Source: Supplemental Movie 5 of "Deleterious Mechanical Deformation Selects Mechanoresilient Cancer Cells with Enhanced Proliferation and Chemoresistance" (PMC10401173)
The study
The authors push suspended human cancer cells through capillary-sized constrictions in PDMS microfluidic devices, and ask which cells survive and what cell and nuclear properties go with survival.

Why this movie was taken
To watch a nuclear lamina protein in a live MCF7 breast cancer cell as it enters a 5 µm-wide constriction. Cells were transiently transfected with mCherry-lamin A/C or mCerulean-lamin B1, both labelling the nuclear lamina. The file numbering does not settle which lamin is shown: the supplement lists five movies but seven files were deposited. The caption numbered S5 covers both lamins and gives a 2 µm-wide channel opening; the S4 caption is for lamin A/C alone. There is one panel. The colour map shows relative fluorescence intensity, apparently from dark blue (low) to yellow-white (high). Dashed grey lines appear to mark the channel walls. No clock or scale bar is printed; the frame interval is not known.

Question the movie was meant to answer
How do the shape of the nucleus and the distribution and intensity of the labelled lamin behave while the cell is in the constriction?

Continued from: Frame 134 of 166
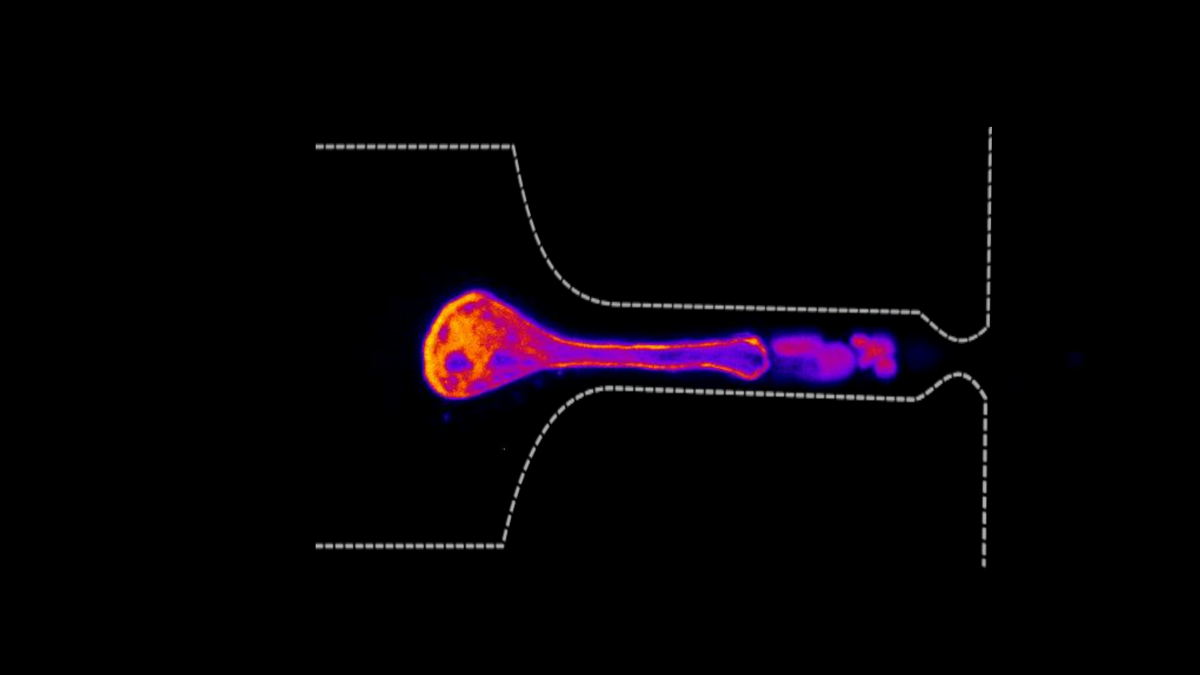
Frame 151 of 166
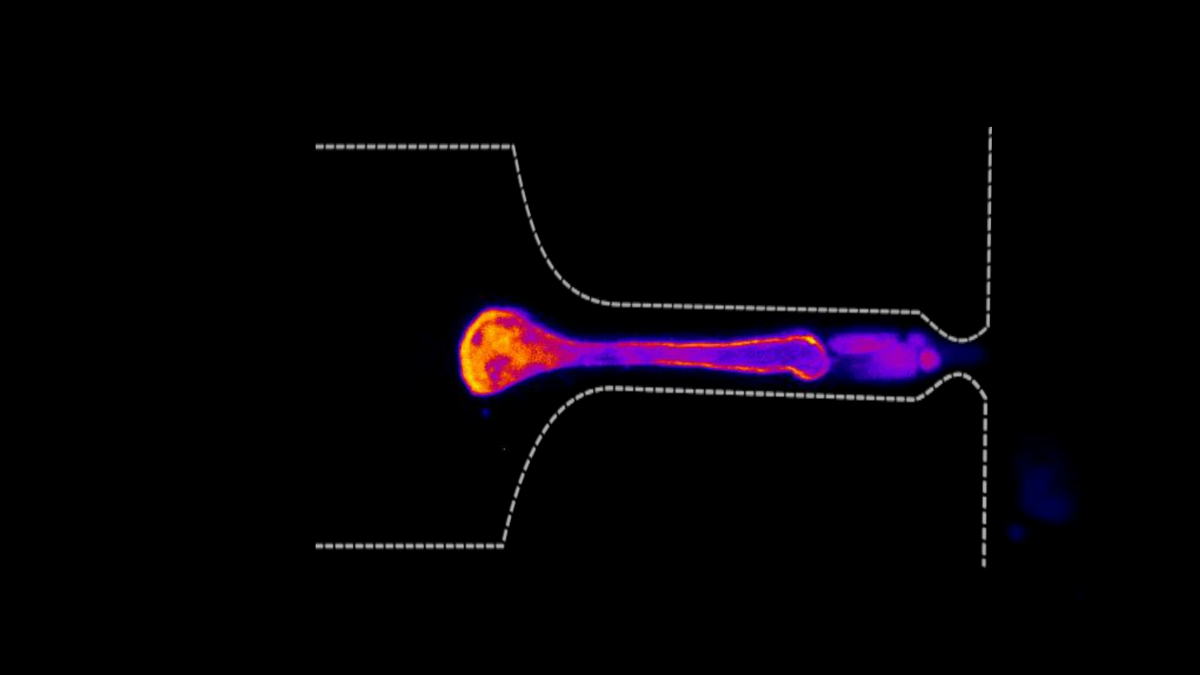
The nucleus speeds up several-fold after a steady advance: about half of its roughly 3.5 µm tip gain and 2.2 µm rear gain comes in the last three frames. The final jump looks larger because a longer pause seems to separate every fifth frame, but the rise starts before it. Faint cytoplasmic signal first threads the narrow exit and rounds up just beyond it. As the surge begins, this body starts to swing aside, and by the end it lies several micrometres to the side, probably swept there by flow. A piece of leading cytoplasm may have detached, or a tethered protrusion swung aside; its edge is unseen. Escape of this cytoplasm could have relieved the exit plug, though a pressure rise would also drive the surge.

Transport still outpaces stretch. The rear reservoir narrows from about 6.5 to 5 µm while the forward shaft broadens, and the presumed nucleolus nearest the neck is drawn into it, so nucleoplasm and chromatin probably keep flowing forward. The waist near the entrance stays about 1.5 µm wide, and its lamina walls become less distinct, through stretching or focus.

The tip bends into a hooked edge, suggesting compression against the clusters ahead. These pack together, and their leading lobe reaches the exit. Lamin dims at the blunt front, but no clear gap is visible.

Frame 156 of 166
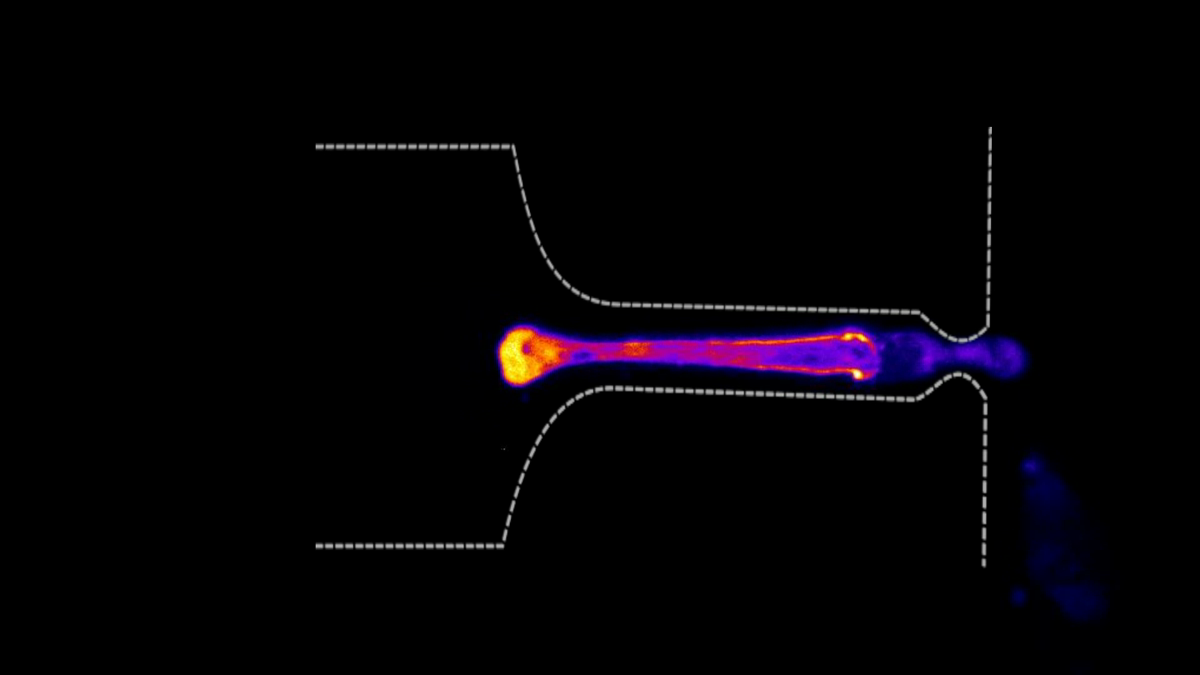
The nucleus advances still faster, gaining roughly 3 µm at its tip, and in the last frame the clusters ahead surge through the narrow exit. Nearly half of the tip gain falls in that one step, but the step probably spans a longer pause, so the true acceleration is milder. Relief of an exit plug and rising pressure both remain possible. The clusters squeeze into a continuous strand with a rounded lobe beyond, so soft nuclear lobes or micronuclei now look likelier than rigid lamin aggregates. The faint body outside elongates, which fits a stretched cytoplasmic protrusion, but no tether is visible.

Transport dominates: the rear gains about 2.3 µm and length grows only about 3%. The rear reservoir shrinks from 5 to 3.5 µm wide, while the entrance neck does not swell but narrows slightly, from about 1.5 to 1.2 µm. A presumed nucleolus passes into that neck, so nuclear contents are probably moving on through it as fast as they arrive. Rear lamin signal rises despite ongoing imaging, probably because emptying envelope gathers there.

Lamina curls inward at both front shoulders, perhaps folding, with a dimmer, diffuse face between them. That could be thinned lamina or defocus; rupture is not shown.

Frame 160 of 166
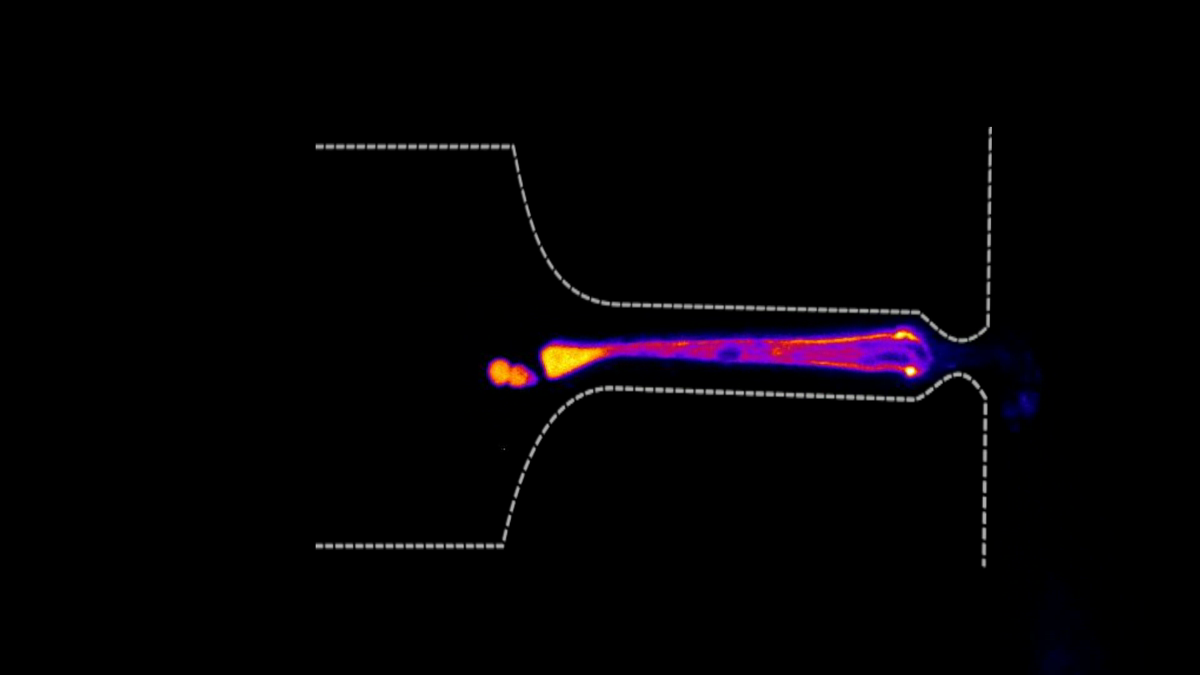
The nucleus reaches the exit funnel and slows, having gained roughly 3 µm at its tip and 2.5 µm at its rear. Its contents move much faster than its envelope: a presumed nucleolus is carried about 9 µm along the shaft, roughly half of that in the first frame, while the rear reservoir narrows from 3.5 to about 2 µm. The rear now saturates evenly, as emptied lamina gathers there.

The clusters ahead leave through the exit, briefly joined by a thin faint strand to the body outside, which supports a tethered protrusion. They are then swept aside and break into dim spots while the nucleus stays behind, so any nuclear link was weak or absent.

A bright two-lobed lamin body appears abruptly behind the rear and lags as the nucleus advances. It could be a pinched-off nuclear lobe or a micronucleus entering focus; a faint spot beside the rear beforehand favours the latter. At the front, a thin curved rim now closes the dim face between the shoulders, so thinned or previously defocused lamina looks likelier than a gap.

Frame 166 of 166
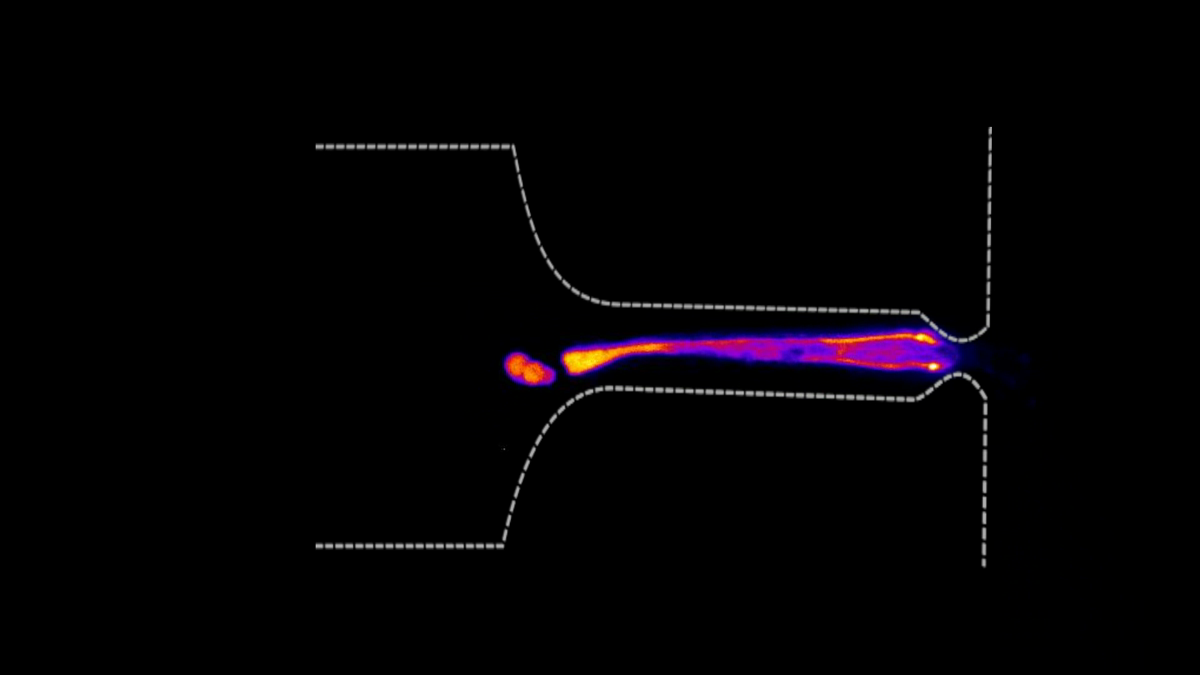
The nucleus is wedging its front into the exit throat, the tightest point of its route, and creeps at roughly a third of its previous pace. The tip gains about 1.6 µm and the rear about 1.3 µm, fairly evenly. Its bright lamina shoulders draw together from about 2.2 to 1.8 µm, consistent with compression by the roughly 2 µm throat.

Contents still outrun envelope: the presumed nucleolus travels about 4 µm forward while the rear narrows and its bright, collapsed lamina lengthens into a tail. Nucleoplasm and chromatin are probably draining from that tail to the front, where lamin is dim and the tip diffuse. Stretch, thinning or defocus could explain that dimness; rupture is not shown.

The two-lobed body no longer lags but follows almost at the rear's pace, so trailing cytoplasm or an unseen tether probably carries it. Spots beyond the exit largely vanish, dispersed or out of focus. The movie ends before the nucleus clears the exit, leaving recovery and survival unanswered.

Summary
The nucleus passes a constriction as a viscoelastic body: lamina resists stretch while chromatin and nucleoplasm can flow within it. Here it starts bean-shaped, about 12 µm long if the channel is 5 µm wide, with wrinkled lamina (frame 1). Its front is drawn into a nose as wrinkles smooth out, probably using slack envelope (frames 6–40). The neck thins to about 1 µm and entry stalls (frames 82–95), so resistance roughly balances the unseen driving force. Entry resumes by frame 116. The neck fills, the rear reservoir empties and presumed nucleoli later travel forward, so transport overtakes stretching (frames 116–160). Lamin-positive bodies ahead leave through the exit as the nucleus accelerates (frames 149–160), perhaps because a plug was relieved. By frame 166 the nucleus is about 23 µm long, its front wedged in the exit throat and its rear a collapsed, lamin-bright tail. It has not cleared the exit. The frame interval is unknown and probably uneven, since every fifth step is about twice as large as the others, so real speeds are unknown too.

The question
Partly answered. Shape is clear: the nucleus goes from bean to bulb-and-neck to long rod, nearly doubling in length (frames 1, 40, 95, 151, 166). Lamin distribution is fairly clear: the rim stays largely continuous but becomes uneven, ending bright at the rear and front shoulders and dim across the leading face (frames 151–166). Intensity is unsettled. Signal falls broadly from frame 1 to 95, then later rises at the rear, but saturation, bleaching and focus shifts (frames 94–98) prevent equating brightness with lamin amount. In the paper's two-lamin cell the red, presumably mCherry-lamin A, signal also falls by more than half, which would fit bleaching. In pipette aspiration, lamin A diluted at the leading tip only above a critical extension rate, while lamin B diluted at once [PMC8928808], so dimming at the tip need not mean rupture. No definite gap appears, yet rupture cannot be excluded without a leakage reporter. The lamin shown is most likely lamin A/C, because the other deposited files account for the remaining captions.

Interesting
1. Lamin-positive bodies precede the nucleus, deform through the exit and disperse (frames 11–160); a two-lobed body follows behind it (frames 159–166). In the paper's two-lamin cell, similar bodies trail the nucleus in the presumed lamin A channel but not in the lamin B1 channel. They could be lamin B1-poor micronuclei, nuclear fragments or overexpression aggregates. Their presence is certain, their identity is not. DNA dye, endogenously tagged lamins and z-stacks would distinguish these.

2. The nucleus narrows well below the channel width, to 1–3 µm, without visible wall contact (frames 40–151). Cytoplasmic flow or a surrounding cytoskeletal layer may shape it before the walls do. I am fairly confident of the narrowing in this plane, not of the cause, and the nucleus in the two-lamin cell lay closer to the wall. Membrane and actin labels, 3D imaging and actin inhibition would test it.

3. Presumed nucleoli outrun the envelope, one by about 9 µm against 3 µm for the tip (frames 156–160), while lamin brightens at the emptying rear. Nuclear contents may flow through a lamina that folds behind them. I am moderately confident. Labelled histone and nucleolar markers, lamin photobleaching and volume imaging could separate flow, folding and lamin redistribution.

